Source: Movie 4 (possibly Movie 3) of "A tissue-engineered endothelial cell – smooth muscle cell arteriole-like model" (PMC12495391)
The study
The authors build a perfusable vessel about 150 µm wide in a collagen I gel by seeding human brain vascular smooth muscle cells into a channel, then human umbilical vein endothelial cells (HUVECs) on top, and test its structure, barrier, response to flow and cell adhesion.

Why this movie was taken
It is one of eight movies of vessels under pulsatile flow, in crosslinked or uncrosslinked gels. By file order this one is most likely an uncrosslinked gel. The input flow is sinusoidal at 1 Hz, with a mean wall shear stress of 20 dyne/cm² and a peak-to-peak amplitude of 20 dyne/cm² (15 if it is Movie 3). Single panel, phase contrast, 10× objective, mid-plane of the vessel, which runs horizontally with gel above and below. No fluorescent marker is shown. Recorded at 10 frames per second; the printed clock runs from 00:00 to 00:04 (apparently min:s). The green and blue grid is an overlay; its scale label is not readable.

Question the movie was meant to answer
Does the vessel's inner diameter change during pulsatile flow, and if so by how much and with what timing?

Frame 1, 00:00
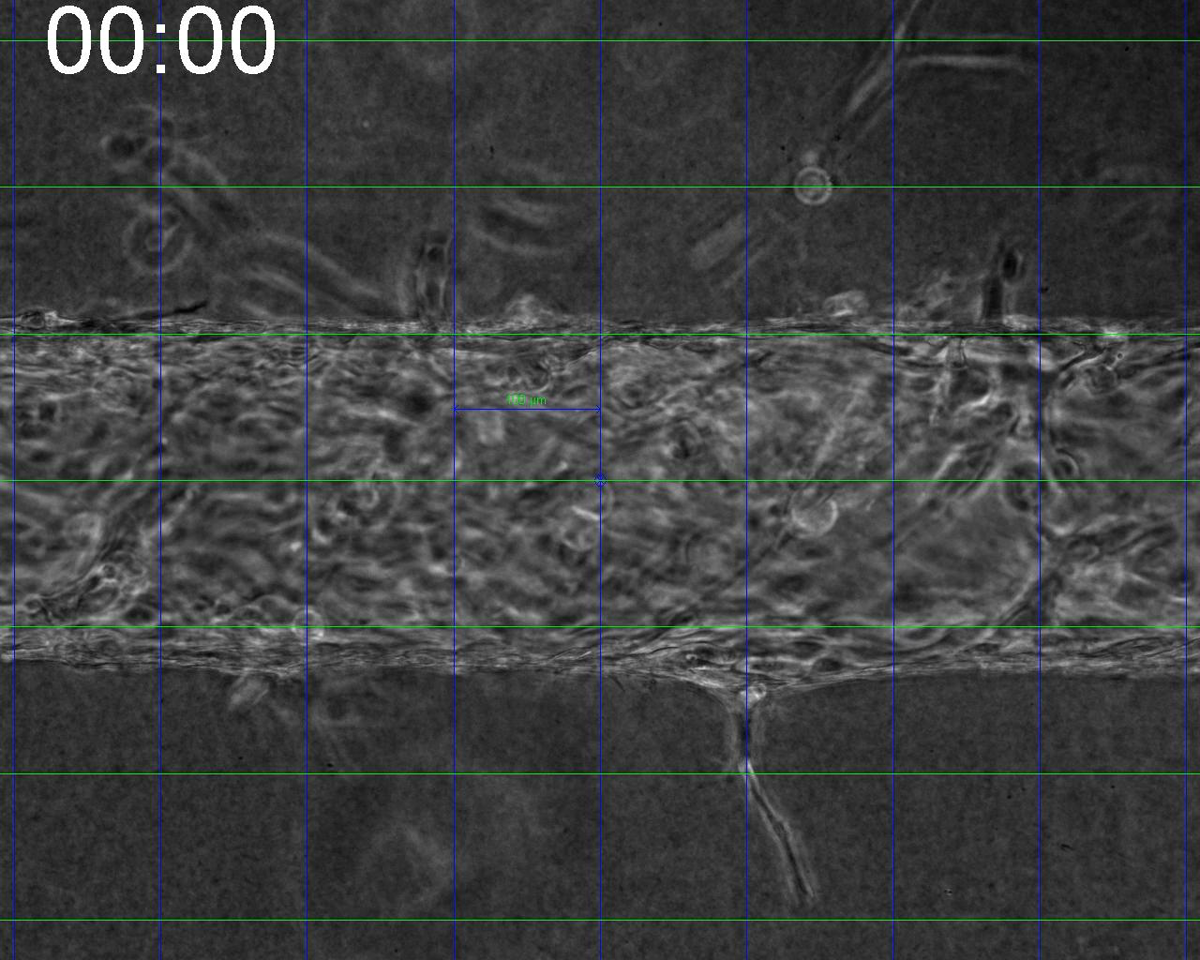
The vessel is an engineered arteriole in which HUVECs should line the lumen, with brain smooth muscle cells around them and collagen I gel supporting the wall. In living arterioles, the endothelium senses shear while smooth muscle sets tone. Each pressure pulse stretches the wall, which recoils as pressure falls. The experiment asks whether this wall does the same at 1 Hz. Active smooth muscle contraction usually takes seconds or longer to develop, so any widening and narrowing within a beat would mostly reflect passive elasticity of cells and gel. Without crosslinking, the gel would be expected to yield more.

At the start, the tube is open, continuous and densely covered by cells. Both walls, cut edge-on at mid-plane, are thin stacks of elongated cells or fibres running along the axis, and the mottled texture between them is probably wall cells above and below focus. Cells have also entered the gel: a slender process leaves the lower wall, which is drawn outward into a cone at its base, suggesting that the process pulls on wall and matrix. These could be invading smooth muscle cells or endothelial sprouts; phase contrast cannot tell. A single frame gives a baseline width, but neither the phase of the pulse nor any movement.

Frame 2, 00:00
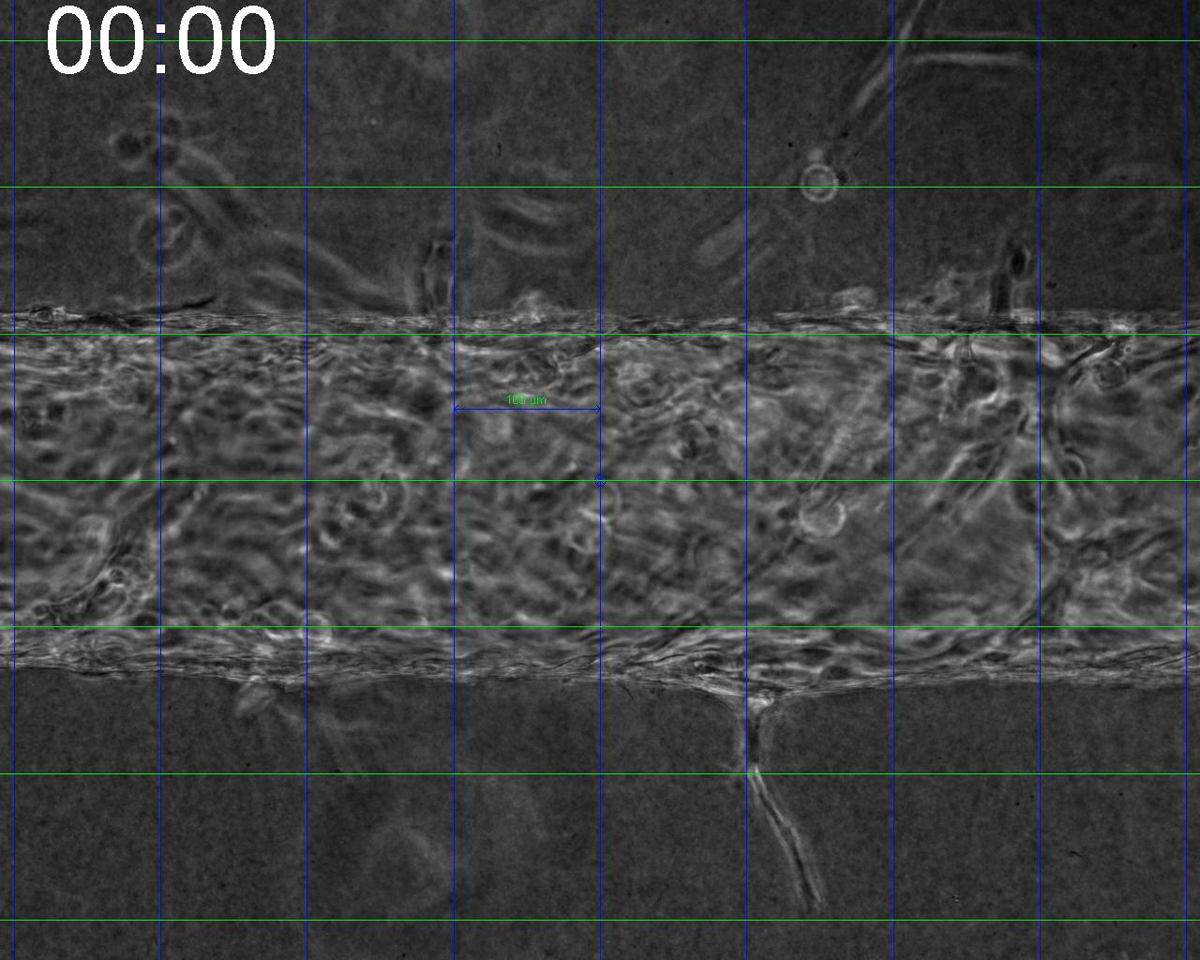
The vessel is distending: both walls move outward, away from each other, and the wall-to-wall width grows by roughly 4%. The lower wall moves nearly twice as far as the upper, and less at the sprout than beyond it. Both frames fall within the same clock second, so this is most likely passive stretch under rising pressure. Smooth muscle relaxation would probably be too slow, though no pressure trace is shown.

The surrounding collagen deforms with the wall. The sprout and its cone-shaped base shift outward with the lower wall and stay attached, the base moving further than the tip. The rounded cell in the upper gel moves outward only about half as far as the nearby wall, as expected if gel strain fades with distance.

Wall and gel cells also shift along the axis by similar amounts, about 5 µm, suggesting the whole gel slides, through axial loading or chamber movement; this does not count as widening. The rounded cell over the lumen moves with its neighbours instead of washing away, so it is probably anchored to the wall. Recoil has not yet been shown.

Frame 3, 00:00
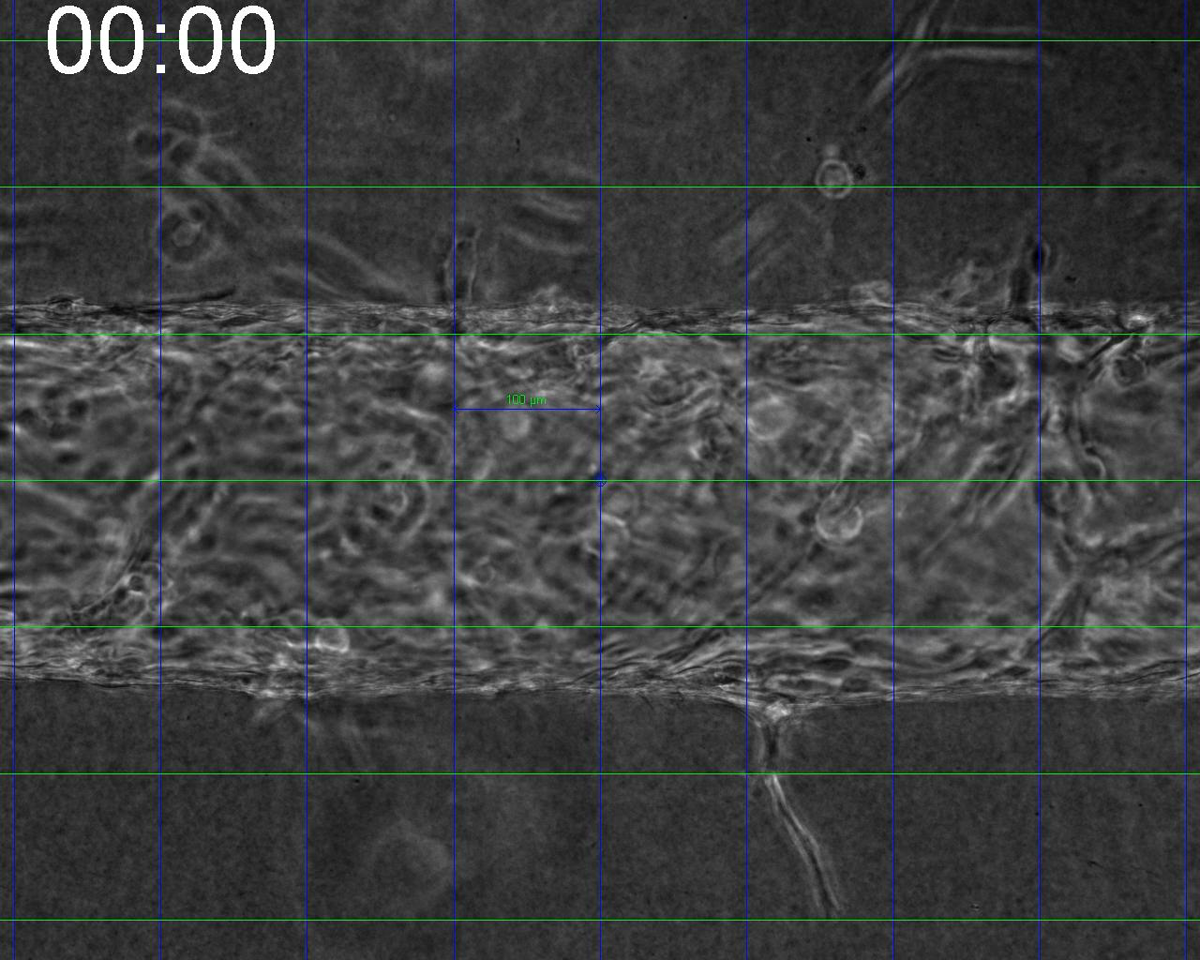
The vessel keeps distending: both walls move further outward, adding roughly another 6% to wall-to-wall width. The lower wall again travels about twice as far as the upper, so either the gel below is softer or the vessel also shifts sideways. The clock has not passed its first second, so this fits the rising part of a single 1 Hz pulse stretching wall and gel passively. Because the input is sinusoidal, recoil should follow, but it has still not been seen.

The collagen just outside the wall takes up part of the strain. The sprout's base moves outward slightly further than its tip, so the gel between them is mildly compressed. The wall on either side moves further still, so the cone at the base flattens, as expected if the sprout is anchored in the gel and holds the wall back.

Wall and gel cells again slide along the axis together, further than either wall moves outward, so diameter must be measured wall to wall. The rounded cell over the lumen travels with them, and a short stretch of the process beside it sharpens. A pale round body also appears nearby, probably because the wall is shifting through the focal plane.

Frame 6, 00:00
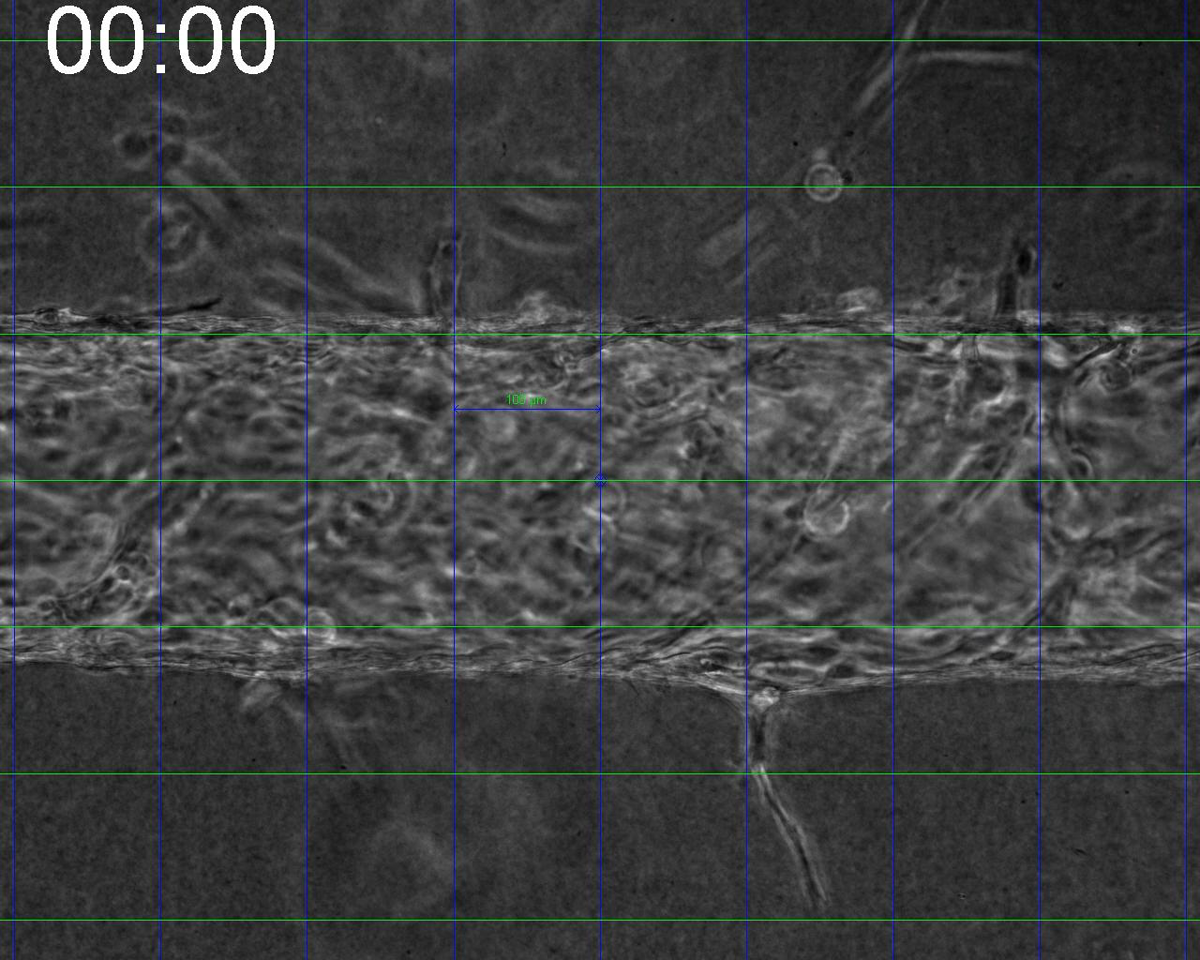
The vessel has begun to recoil: after lingering near its widest for about a tenth of a second, both walls move inward, and wall-to-wall width falls by roughly 7%. That reverses about 70% of the widening seen since the first frame. This is the expected second half of the pulse, and a turnaround within a fraction of a second points to elastic energy stored in wall and collagen rather than smooth muscle contraction, which probably could not develop this fast. Without a pressure trace, any lag between pressure and diameter remains unknown.

The gel rebounds with the wall. The sprout's base moves toward the lumen somewhat more than its tip does, so the collagen compressed between them re-expands, and the sprout stays attached. The rounded cell in the upper gel follows its wall by a little under half as much.

Wall and gel cells still slide along the axis together. At the crest they creep slightly further forward although the walls have already started inward, the first hint that axial motion lags the diameter. The pale round body near the anchored cell fades again, supporting the idea that the wall moves through focus with each pulse.

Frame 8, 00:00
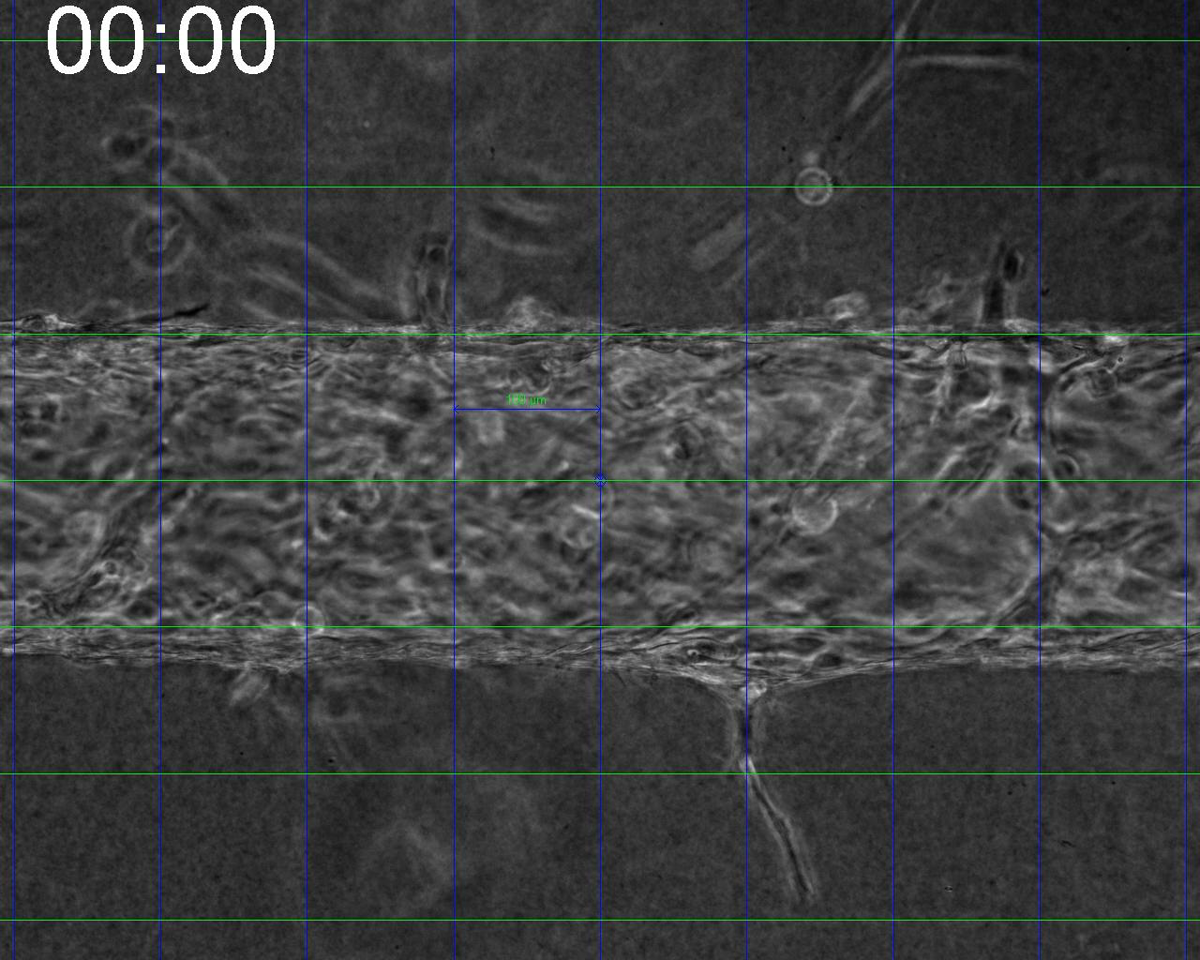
The vessel is still recoiling: both walls move steadily toward the lumen, and wall-to-wall width drops by roughly another 5%. The tube passes through the width it had in the first frame and is now about 2–3% narrower, so recording began partway up a pressure pulse, not at the low point. Wall and collagen give back the whole stretch seen so far within the beat. That fits a mainly elastic wall under falling pressure, with smooth muscle tone probably setting its stiffness rather than driving the movement. The low point is not established, so the full swing and any slow creep still need further beats.

The sprout stays anchored and is carried inward, its base moving about half again as far as its tip, so the collagen between them keeps re-expanding. The wall on either side moves inward further than the base, so the cone deepens again, which favours tethering by the sprout.

Wall and gel cells again shift along the axis together, which is not narrowing. The rounded cell over the lumen remains in place among its neighbours, and the longer process beside it comes back into focus, consistent with the wall retracing its path in depth.

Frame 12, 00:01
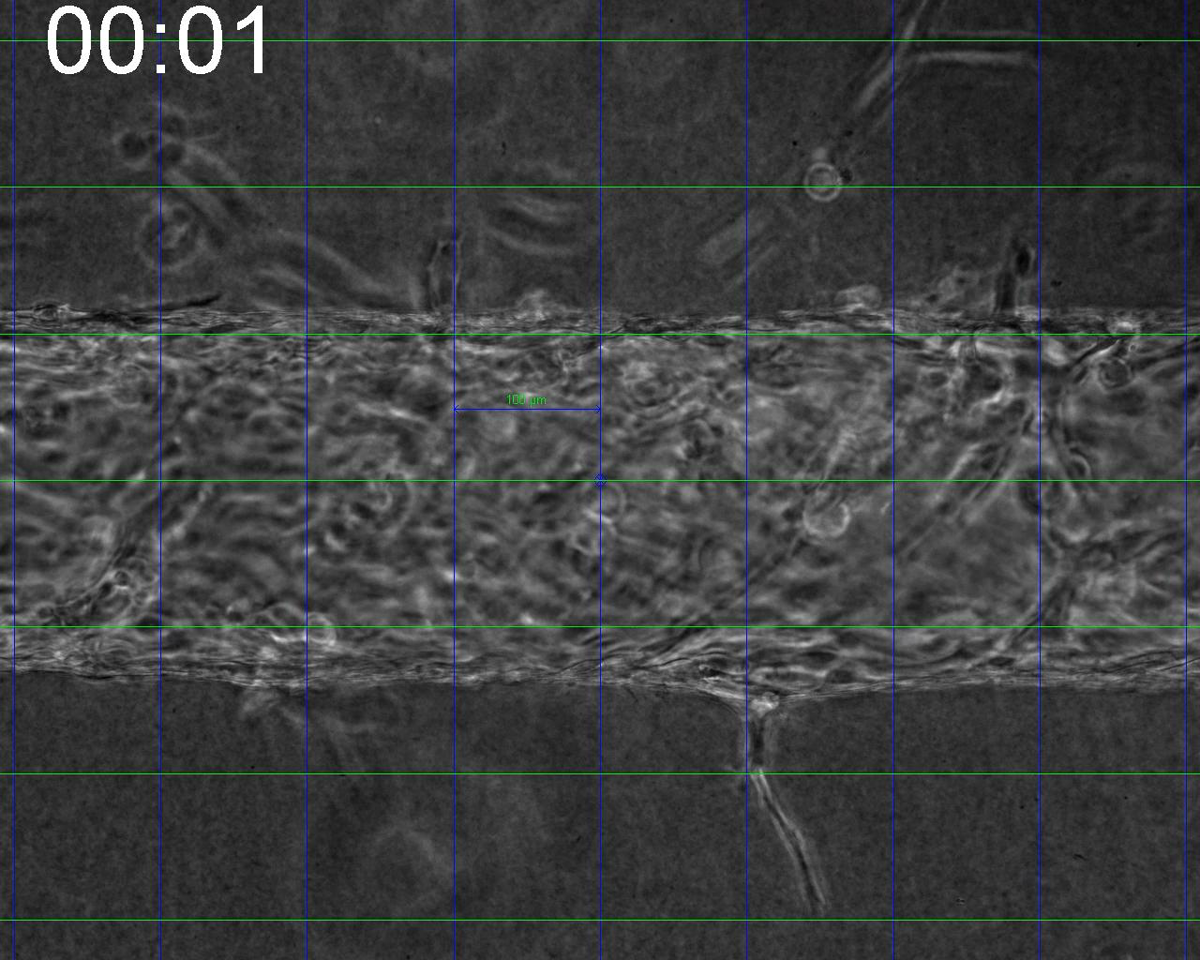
The vessel has finished recoiling and is distending again, so a second stretch cycle has begun. The walls close by another 2%, to about 227 µm across the outer walls, and are only slightly wider a tenth of a second later. They then part, leaving wall-to-wall width roughly 9% greater than at the start of this interval and about 11% above the low. The low falls a little under 0.9 s after recording began. Just after 1 s the walls are back close to their first-frame width and opening again, so wall motion keeps pace with the 1 Hz pulse. That supports passive stretch over smooth muscle relaxation and contraction.

Most of this widening occurs in the last tenth of a second, which looks steeper than a sine wave. The delivered pressure may not be purely sinusoidal, or the wall may yield more easily near its narrowest width; uneven frame timing could also contribute.

The lower wall moves outward about 1.7 times as far as the upper and least at the sprout, which stays anchored and probably holds it back. Upper-gel cells move less than their wall. Everything again slides along the axis, reversing with each half-cycle, so this motion is also pulse-driven rather than steady drift.

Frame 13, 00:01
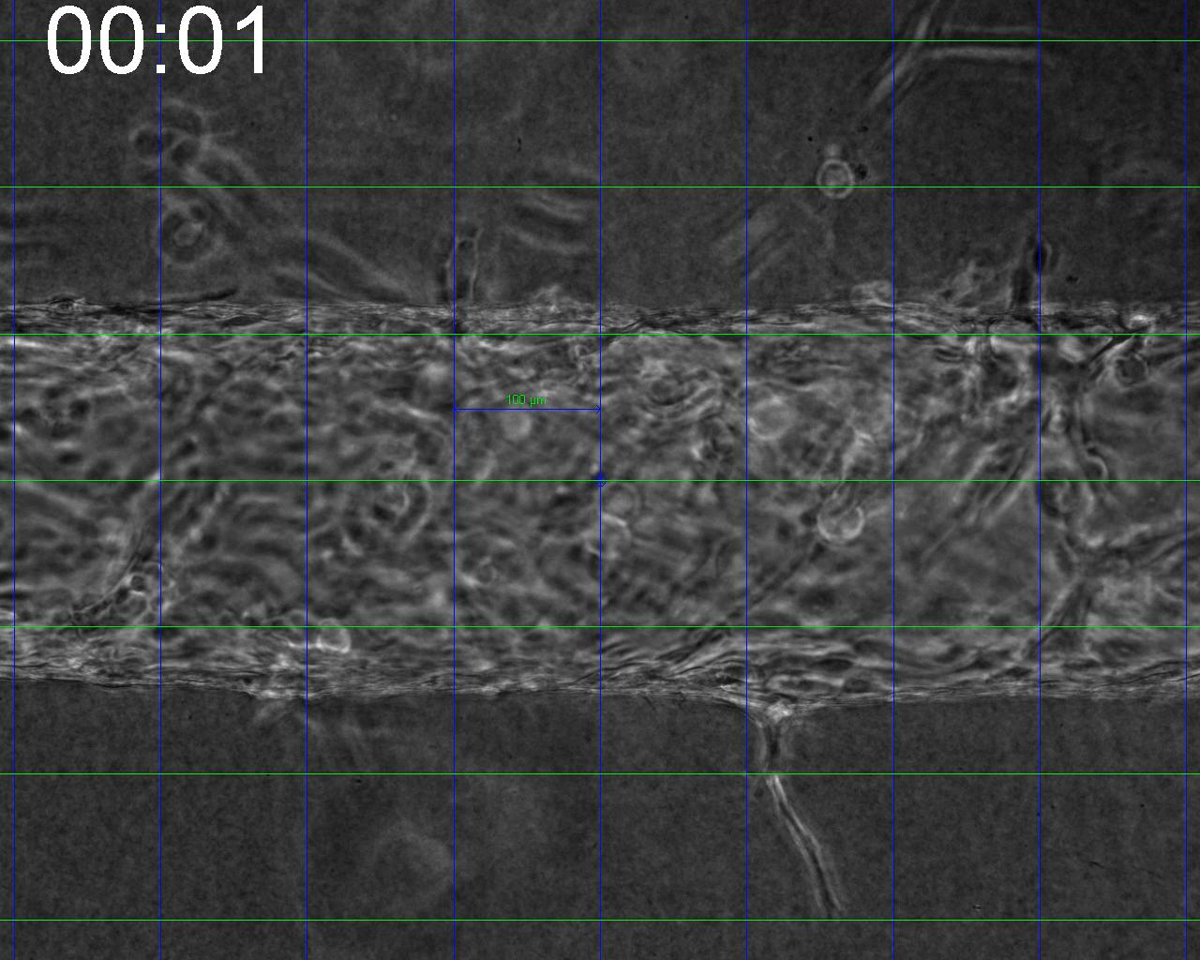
The vessel is still distending in its second beat. Both walls move outward and wall-to-wall width grows by roughly another 4%, to about 263 µm, essentially the widest reached in the first beat. A full beat of loading has therefore neither visibly weakened the wall nor left it stiffer. Counted from the low, the vessel has widened by about 16%. That fits passive elastic distension; smooth muscle tone may set the stiffness. At a given flow, widening should also lower the shear on the endothelium.

The collagen below the vessel is compressed again, though only slightly in this step: the sprout's base shifts outward a little more than its tip, while the sprout stays attached. In the upper gel, a rounded cell moves outward about two-thirds as far as the wall, so strain again fades with distance.

Wall and gel cells slide along the axis together by about 10 µm, further than either wall moves outward. The pale round body beside the anchored cell returns as the vessel widens, as in the first beat, which strengthens the focus-shift explanation over a new cell arriving.

